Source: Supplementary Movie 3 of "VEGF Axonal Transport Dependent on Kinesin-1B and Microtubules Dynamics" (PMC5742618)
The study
The authors culture hippocampal neurons from embryonic Sprague-Dawley rats, express fluorescently tagged VEGF in them, and use live confocal imaging to ask whether VEGF moves within axons and whether microtubules and the motor protein kinesin-1B have any part in it.

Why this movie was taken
It is a two-colour live recording of one stretch of axon in a neuron co-transfected with both tagged proteins; no drug or shRNA is applied. VEGF-eGFP (human VEGF165) is green; kinesin-1B-DsRed (mouse KIF5B) is red. Three panels show the same field: merge (top), VEGF-eGFP (middle), kinesin-1B-DsRed (bottom). The cell body is toward the left and the axon terminus toward the right. The caption says the axon is 7 days old; the methods say transfection at 7 days and imaging 24 h later. Frames are 1.83 s apart, clock 0 to 14.64 s; file frames may repeat. Scale bar 5 µm. The heading printed on the frames is the authors' own label.

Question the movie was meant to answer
How do the VEGF-eGFP and kinesin-1B-DsRed signals in this axon behave over time, each on its own and relative to one another?

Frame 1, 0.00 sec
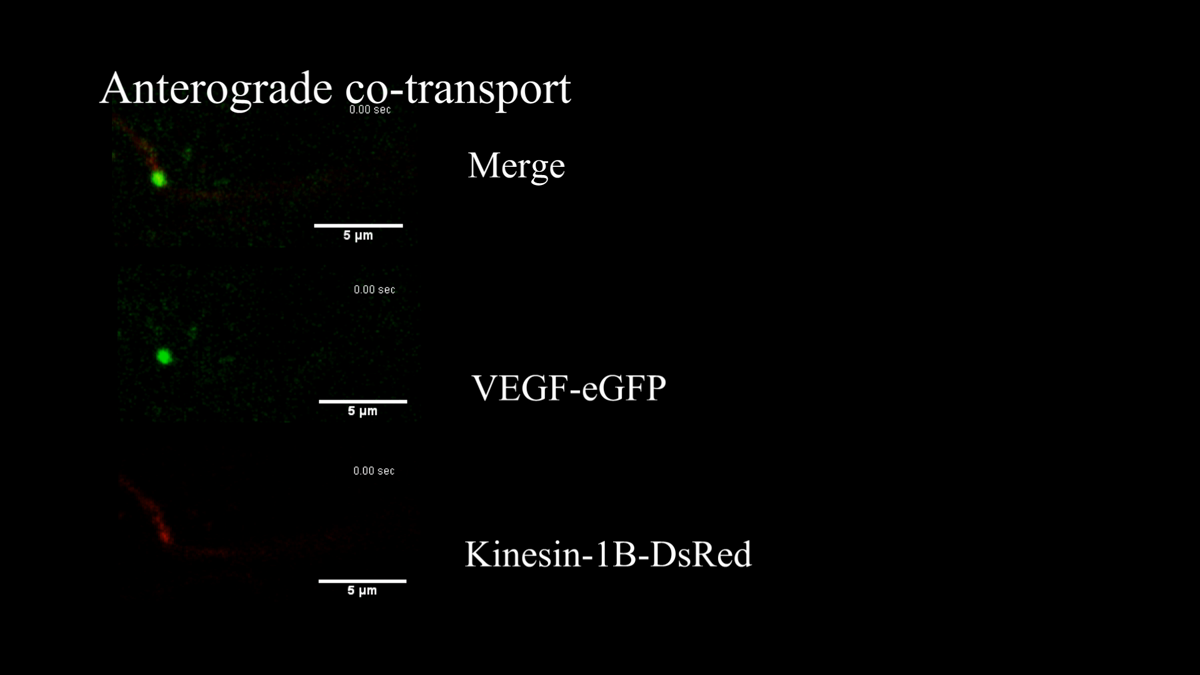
The axon is a supply line: a neuron packages secreted proteins such as VEGF in the cell body, and motors carry the membrane-bound carriers along microtubules. In axons generally, microtubule plus ends point toward the terminus, so kinesin-1, which steps toward plus ends, drives outward transport, while dynein pulls cargo back. KIF5B is the heavy chain of one kinesin-1, and much of a cell's kinesin-1 is normally folded, inactive and not bound to cargo. The recording tests whether VEGF moves here and whether kinesin-1B signal moves with it.

At the start, VEGF-eGFP is concentrated in one compact carrier a little under 1 µm short of a bend in the axon, with almost none spread along the shaft, as expected for protein enclosed in a vesicle. At nearly 1 µm across, the spot could be a blurred bright vesicle or a cluster of several. Kinesin-1B-DsRed runs along the shaft, probably mixing free and bound motor, and its brightest point in the whole field is a spot at the carrier, about twice as bright as the nearby shaft. That is what motor on the cargo would look like, but some VEGF-eGFP light leaking into the DsRed channel would look the same. From about 3 µm past the bend the labelled axon looks dim and broad, probably because it slopes out of the focal plane there. Direction and speed cannot be judged yet.

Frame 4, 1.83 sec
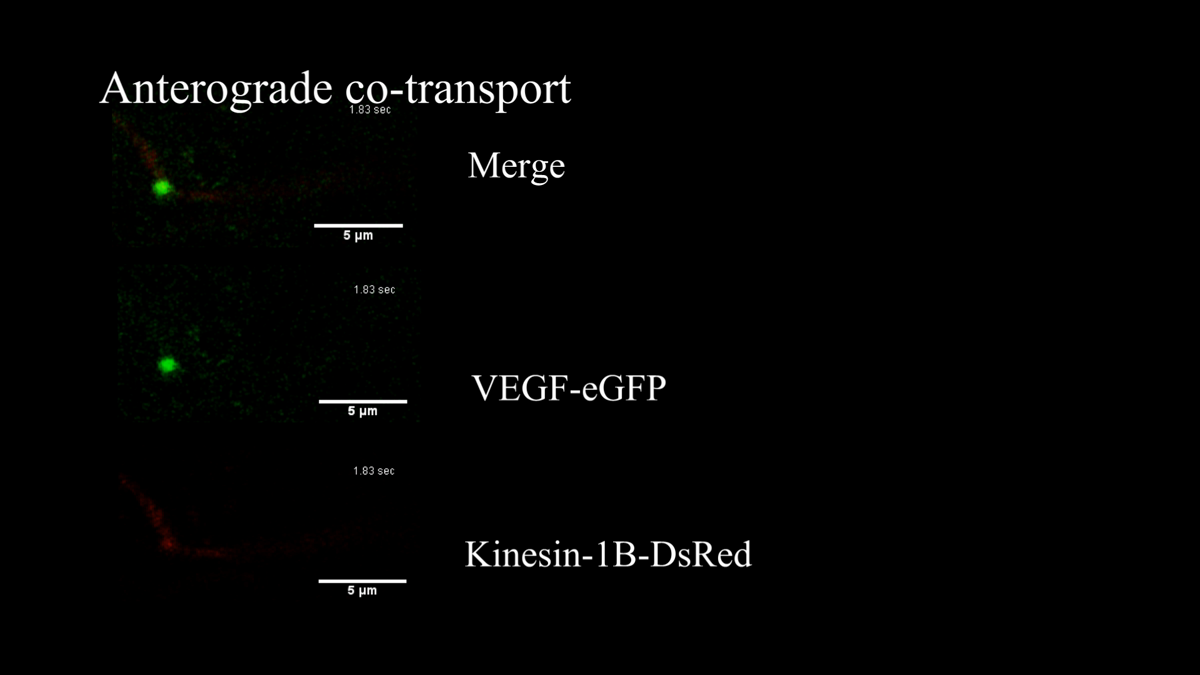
The VEGF carrier is advancing toward the terminus. It moves about half a micron along the axon and now lies just short of the corner. The kinesin-1B-labelled shaft stays in place while the carrier shifts, so the axon itself did not drift. The average, roughly 0.3 µm/s, is slower than the 0.5–1 µm/s typical of a freely running kinesin-1. A brief pause, drag on a large carrier, opposing dynein or the turn in the track could each explain that, and one step could still be a random excursion.

The kinesin-1B-DsRed spot shifts by the same half micron and again peaks at the carrier, about one and a half times as bright as the strongest shaft behind it, while the site it left dims. That fits motor travelling with the cargo, although labelled motor also extends along the shaft ahead and behind, and leakage of VEGF-eGFP light would shift identically. VEGF-eGFP stays compact, so the cargo appears to move as one unit.

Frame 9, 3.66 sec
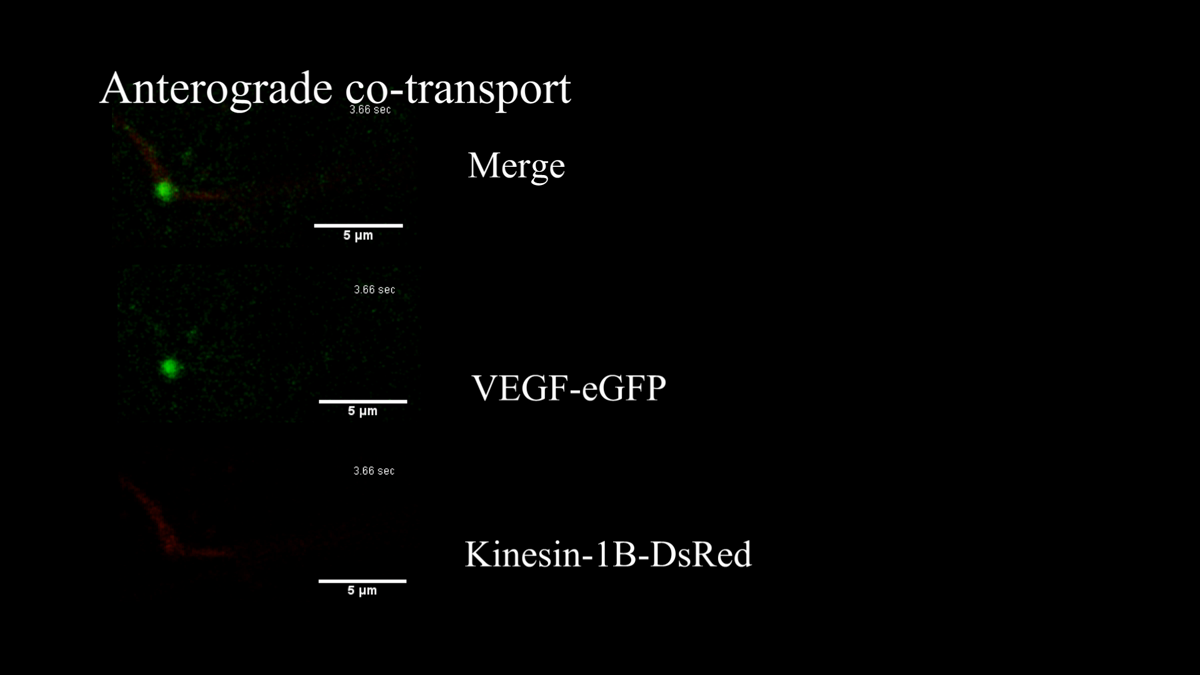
The VEGF carrier has nearly stalled as it enters the corner where the axon turns. It creeps only about 0.2 µm further toward the terminus, averaging roughly 0.1 µm/s. This shift is close to what can be resolved, but it continues the outward direction. The VEGF signal stays compact, so nothing suggests that the cargo is splitting or releasing protein. In other axons, synaptic vesicle precursors pause where a microtubule ends until they reach a neighbouring one (PMC7873188), and cargo can also stop when motors detach or pull against dynein. Any of these could be happening here, and the movie does not resolve the tracks.

Kinesin-1B-DsRed still peaks within about 0.1 µm of the carrier, but the peak is weaker and merges into a broader, uneven patch on the shaft, while the labelled stretch beyond stays put. VEGF-eGFP is also slightly dimmer and broader, so a small focus change may have weakened both. Shared position therefore continues, but this near-motionless step says little about whether motor rides on the carrier or simply fills the shaft around it.

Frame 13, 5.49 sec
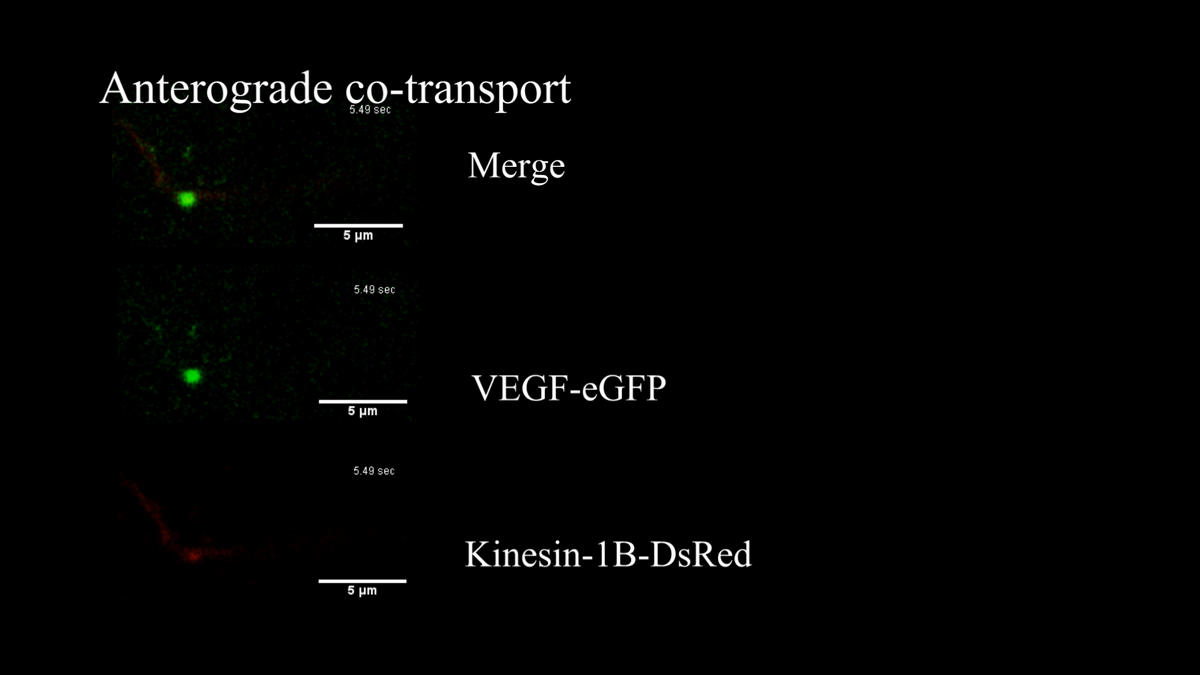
The VEGF carrier breaks out of its near-stall and runs around the turn, covering about 1.3 µm toward the terminus. Its average of roughly 0.7 µm/s is within the usual kinesin-1 range and too large and directed for a random excursion. The earlier slowness therefore looks like a pause at the bend, probably ended when motors re-engaged or found a continuous track, though the tracks remain unseen.

Kinesin-1B-DsRed now forms a distinct spot just past the bend, at the carrier's new position, while the corner it left has dimmed and the flanking shaft keeps its course. This strengthens the case that some labelled motor rides with the cargo, because the spot now stands clear of the strongest shaft signal. Leakage from the bright VEGF-eGFP could contribute, but parts of the carrier with similar VEGF brightness show about twice the kinesin-1B signal they did 1.83 s earlier, which a fixed leak would not readily produce. Shared movement still cannot show that this motor supplies the force.

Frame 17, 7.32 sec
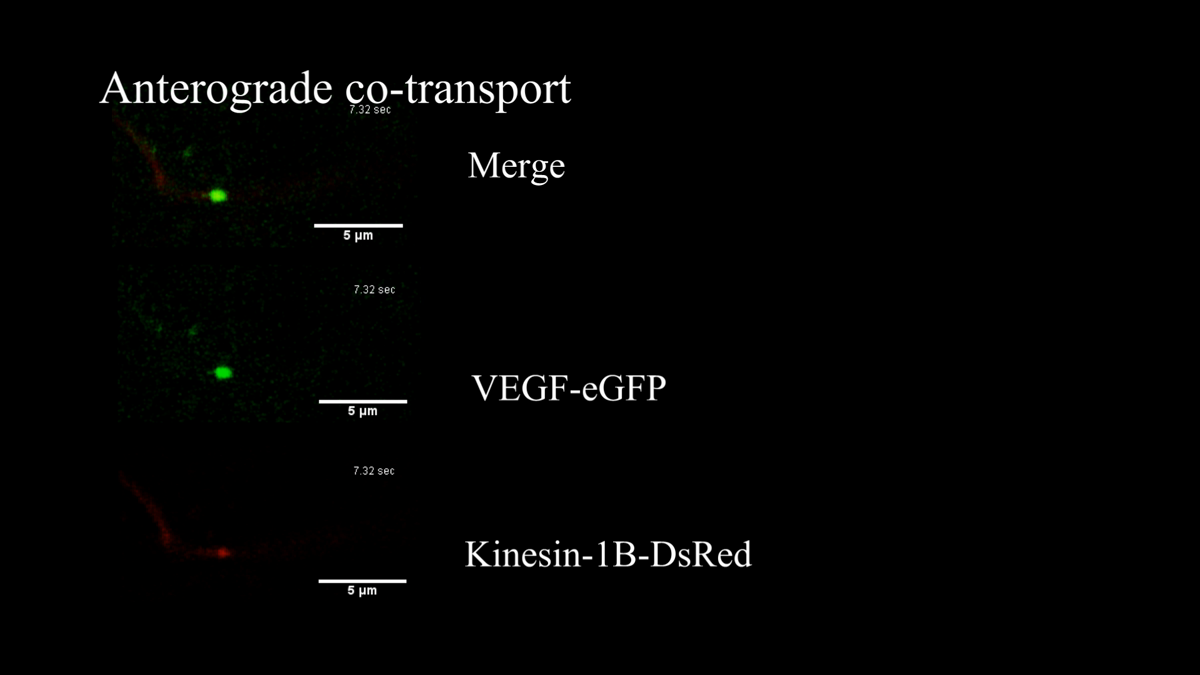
The VEGF carrier is now in sustained outward transport along the straight axon beyond the bend. It advances about 1.7 µm toward the terminus, averaging roughly 0.9 µm/s, near the upper end of the usual kinesin-1 range. Two fast steps in succession fit processive, motor-driven movement on a continuous track and support reading the earlier slowness as a pause at the bend. The carrier looks slightly elongated along the axon, with a short VEGF-eGFP tail behind it. That could be membrane drawn out under pull, a second small vesicle following, or blur from movement during the scan.

The compact kinesin-1B-DsRed spot covers the same distance and stays with the carrier, while its previous site returns to fainter shaft signal and the bend keeps its label. Matched movement over this second step makes motor carried with the cargo more likely than chance overlap with shaft motor. Some bleed-through remains possible, and other motors could still contribute to the pull.

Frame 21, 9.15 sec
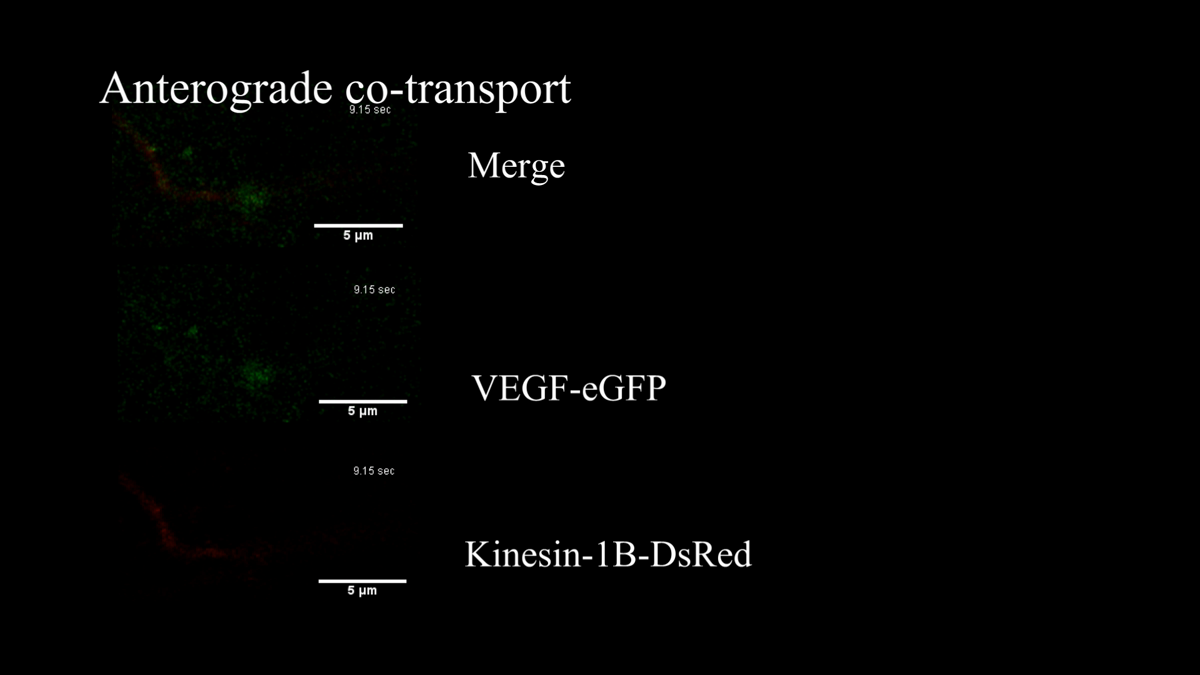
The VEGF carrier probably keeps running toward the terminus but leaves the focal plane. Its compact signal is replaced by a dim, hazy patch nearly 2 µm across, centred about 1.9 µm further along the axon. If this is the same carrier, it averaged about 1 µm/s, continuing the fast run. The axon itself supports defocus: its kinesin-1B-labelled shaft has looked dim and about twice as broad from roughly this point onward since the first frame, so the axon probably slopes out of focus here. Bursting or secretion could also disperse VEGF-eGFP, but freely released protein should diffuse away well within 1.8 s rather than linger as a cloud. A compact or better-bounded spot further on would favour defocus. The weak VEGF puncta near the bend stay where they were, still in focus.

The kinesin-1B-DsRed spot has left its previous site, while the labelled shaft up to that point persists. Only a very faint excess of kinesin-1B signal lies within the VEGF haze. The loss of a sharp spot cannot be read as motor detaching, because defocus spreads both signals; their joint fading also fits leakage of VEGF-eGFP light. The co-transport evidence therefore gains little here.

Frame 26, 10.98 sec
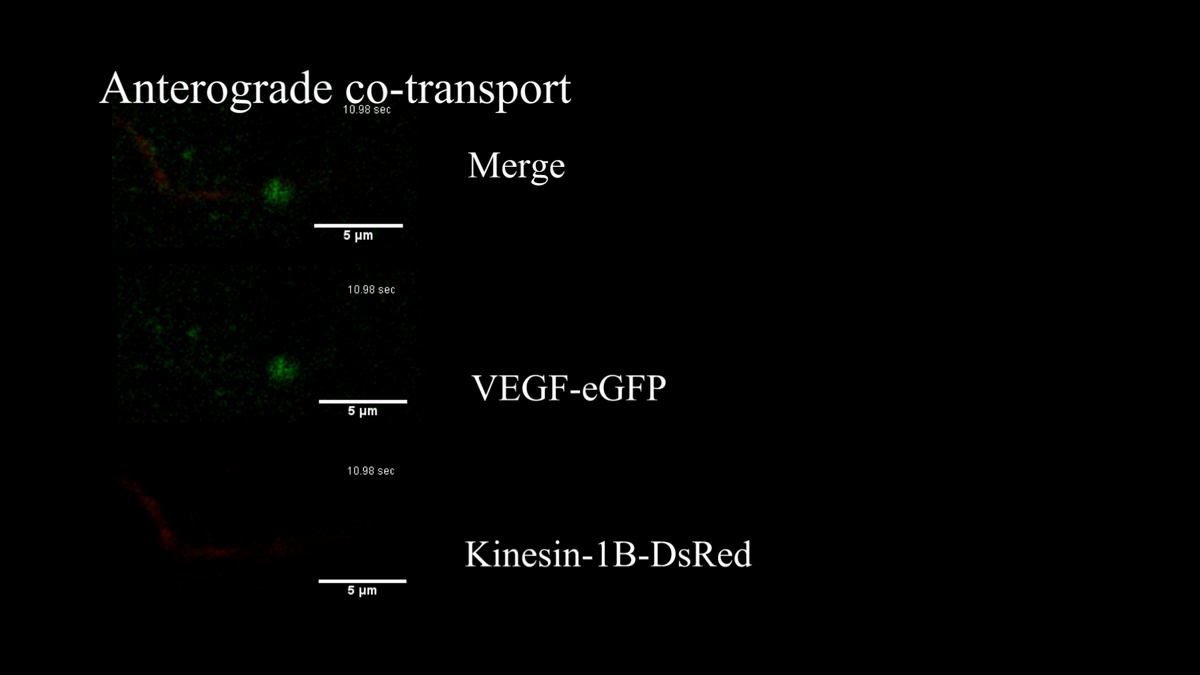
The VEGF carrier is still intact and still running toward the terminus. Its signal is again brighter and rounded, about 1.5 µm further along, an average near 0.85 µm/s, so the outward run has now lasted four time points at close to kinesin-1 speed. Recovery of a bright, bounded signal makes bursting or secretion at the previous time point unlikely, because released VEGF-eGFP would not gather again; a change in focus is the simpler explanation. The carrier still looks wider than at the start, probably from remaining defocus rather than swelling. A weak VEGF punctum on the shaft short of the bend has not moved, so VEGF in this axon is not all being swept outward together. A clearer one, also still, lies about 2 µm off the shaft and may not belong to this axon.

A faint, diffuse kinesin-1B-DsRed patch has appeared around the carrier's new position, at least twice as bright as the same stretch of shaft before the carrier arrived. Shaft motor alone does not explain that, so the signal is travelling with the cargo. It could still be leakage, because the stationary VEGF punctum off the shaft shows DsRed-channel signal in a similar proportion to its VEGF.

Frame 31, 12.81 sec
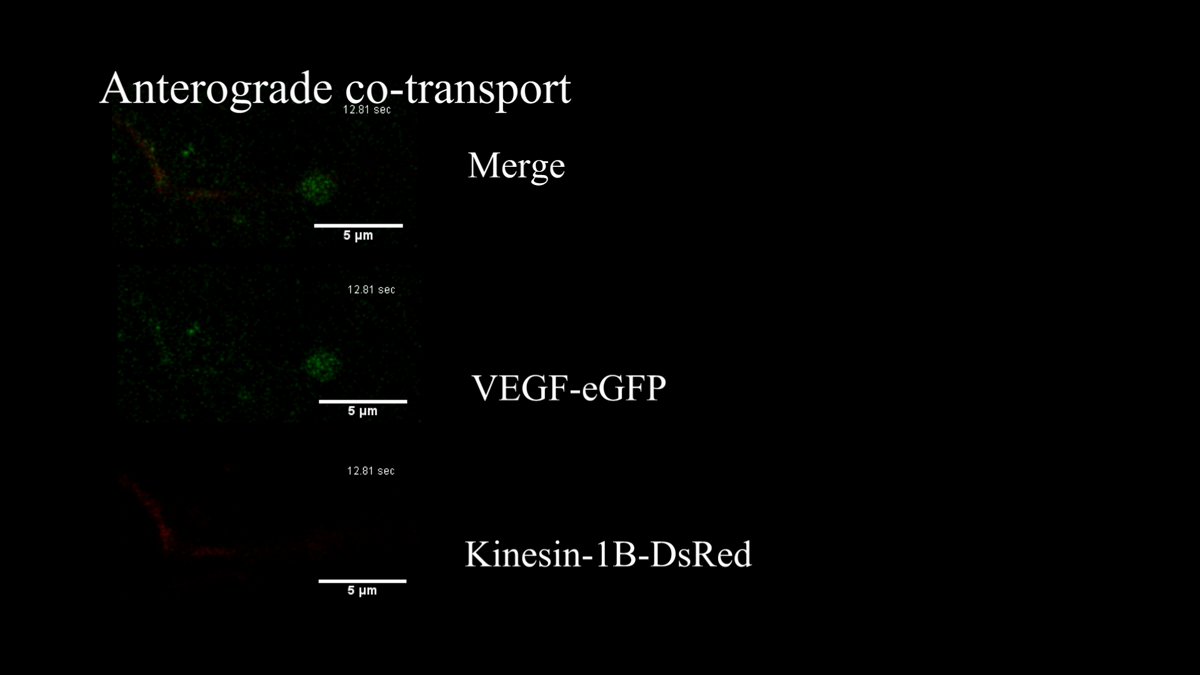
The VEGF carrier makes its fastest step yet, about 2.3 µm toward the terminus, averaging roughly 1.2 µm/s with no reversal. That is at or slightly above the usual kinesin-1 range: little drag and a clear track could allow it, but faster kinesin-3 motors could contribute. In sympathetic neurons, carriers of BACE1 that depend on the kinesin-3 KIF1A average about 1.4 µm/s outward (PMC5132087). VEGF-eGFP has dimmed while spreading into a round disc nearly 2 µm wide, which fits one carrier moving further out of focus better than membrane swelling or protein release.

A faint kinesin-1B-DsRed patch now surrounds the carrier's new position, at more than twice that stretch's earlier shaft level, and the patch at its previous site has faded. The kinesin-1B-channel signal has therefore made this long step with the carrier. That supports motor staying aboard, but the patch is weak enough for leakage of VEGF-eGFP light to account for all of it, and leakage would move identically.

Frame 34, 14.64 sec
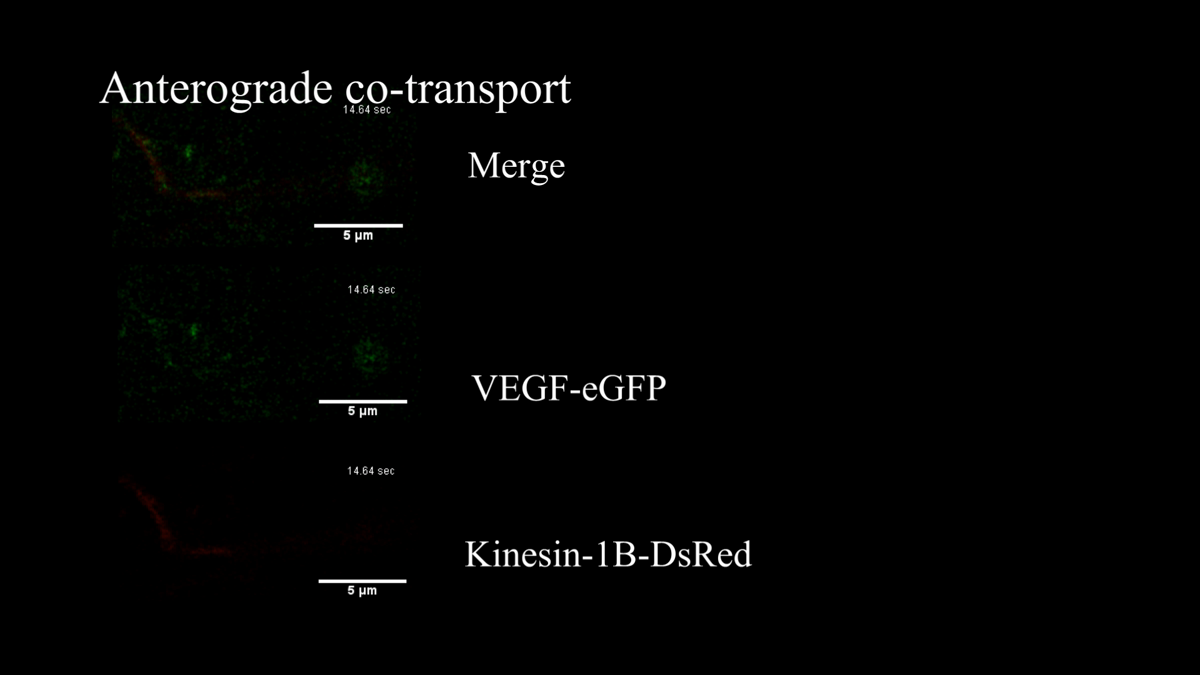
The VEGF carrier ends the recording still running outward, with its largest step, about 2.7 µm toward the terminus, an average near 1.5 µm/s. That is faster than kinesin-1 usually moves alone. Low drag, or help from faster kinesin-3 motors, could explain it, although the carrier's blurred centre makes the figure approximate. VEGF-eGFP is dimmer but remains a bounded disc about 2 µm wide, again pointing to defocus rather than release.

Kinesin-1B-DsRed persists on the shaft around the bend. A very faint haze has also moved to the carrier's new position, where the shaft was at least twice as dim at earlier time points, and the haze at its previous site is gone. Kinesin-1B-channel signal thus follows the carrier to the end, but at this level leakage of VEGF-eGFP light could supply it.

Overall, one VEGF carrier paused at the bend, then travelled about 11 µm outward in 11 s without a visible reversal. A kinesin-1B signal accompanied it at every time point: spots up to 7.32 s, weakest at 3.66 s, and faint hazes afterwards. The spots at 5.49 and 7.32 s are the best evidence for real motor, because they are too bright for the leak that could explain the hazes. Together these support VEGF transport with kinesin-1B probably aboard, but only perturbing the motor could show that it is required.

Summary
Neurons package VEGF into membrane carriers, which motors haul along microtubules; in axons generally, kinesins drive the outward trips. Here one VEGF-eGFP carrier starts just short of a bend, advances about 0.7 µm by 3.66 s and nearly stalls in the corner. It then breaks out, covering about 3 µm by 7.32 s, and runs on to the last frame at 14.64 s. The run totals about 11 µm in 11 s, averaging 1 µm/s, with no visible reversal. Its average speed rises from about 0.7 to 1.5 µm/s, with one dip at 10.98 s. From 9.15 s the VEGF signal is broad and dim, but its partial recovery at 10.98 s and bounded outline favour a carrier out of focus over release; the labelled axon itself looks dim and broad along that stretch from the first frame. Most kinesin-1B-DsRed stays along the shaft, as expected for a mixed pool of free and bound motor. On top of it, a local kinesin-1B signal accompanies the carrier throughout: a spot from 0 to 7.32 s, weakest at 3.66 s, then a faint haze.

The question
Largely for movement, only partly for attachment. VEGF transport is clear: the carrier moves outward at motor-like speed while the labelled shaft stays put. Kinesin-1B behaves differently overall, with most of its signal stationary, but a small part moves with the carrier at every step, and each site it leaves fades toward shaft level. The remaining doubt is leakage of VEGF-eGFP light into the DsRed channel. A stationary VEGF punctum off the shaft shows DsRed-channel signal in about the proportion seen in the late hazes, so leakage could explain those. The spots at 5.49 and 7.32 s carry about twice the signal seen at 3.66 s for similar VEGF brightness, which a fixed leak would not readily give, so motor aboard is probable. A neuron expressing VEGF-eGFP alone would settle it. One carrier in one axon cannot show that kinesin-1B is required, nor that microtubules are.

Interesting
First, the carrier stalls at the bend and then escapes into a fast run. The corner may hold microtubule ends or crossings, or opposing dynein may win briefly. The stall is clear; its link to the bend is a guess from one event. Imaging many carriers at bends and straight stretches, with labelled microtubules or plus ends, would test it.

Second, the carrier speeds up beyond the usual kinesin-1 range. A kinesin-3 such as KIF1A might share the load: in vitro, one KIF1A construct ran at about 1.8 µm/s against about 0.5 µm/s for kinesin-1 (PMC7939386). If the axon slopes out of the focal plane, the true speeds are slightly higher still. The trend is fairly secure, although defocus blurs the final positions; the mechanism is speculative. Faster imaging with KIF1A or KIF5B knockdown would test it.

Third, a faint VEGF punctum about 2 µm off the labelled shaft stays nearly still throughout, and a weaker one on the shaft does too. The first could be a docked store in a neighbouring process, or VEGF outside the cell; the second may be a carrier at rest in this axon. Their immobility is fairly certain, their identity is not. A membrane label and a pH-sensitive VEGF tag would distinguish these.

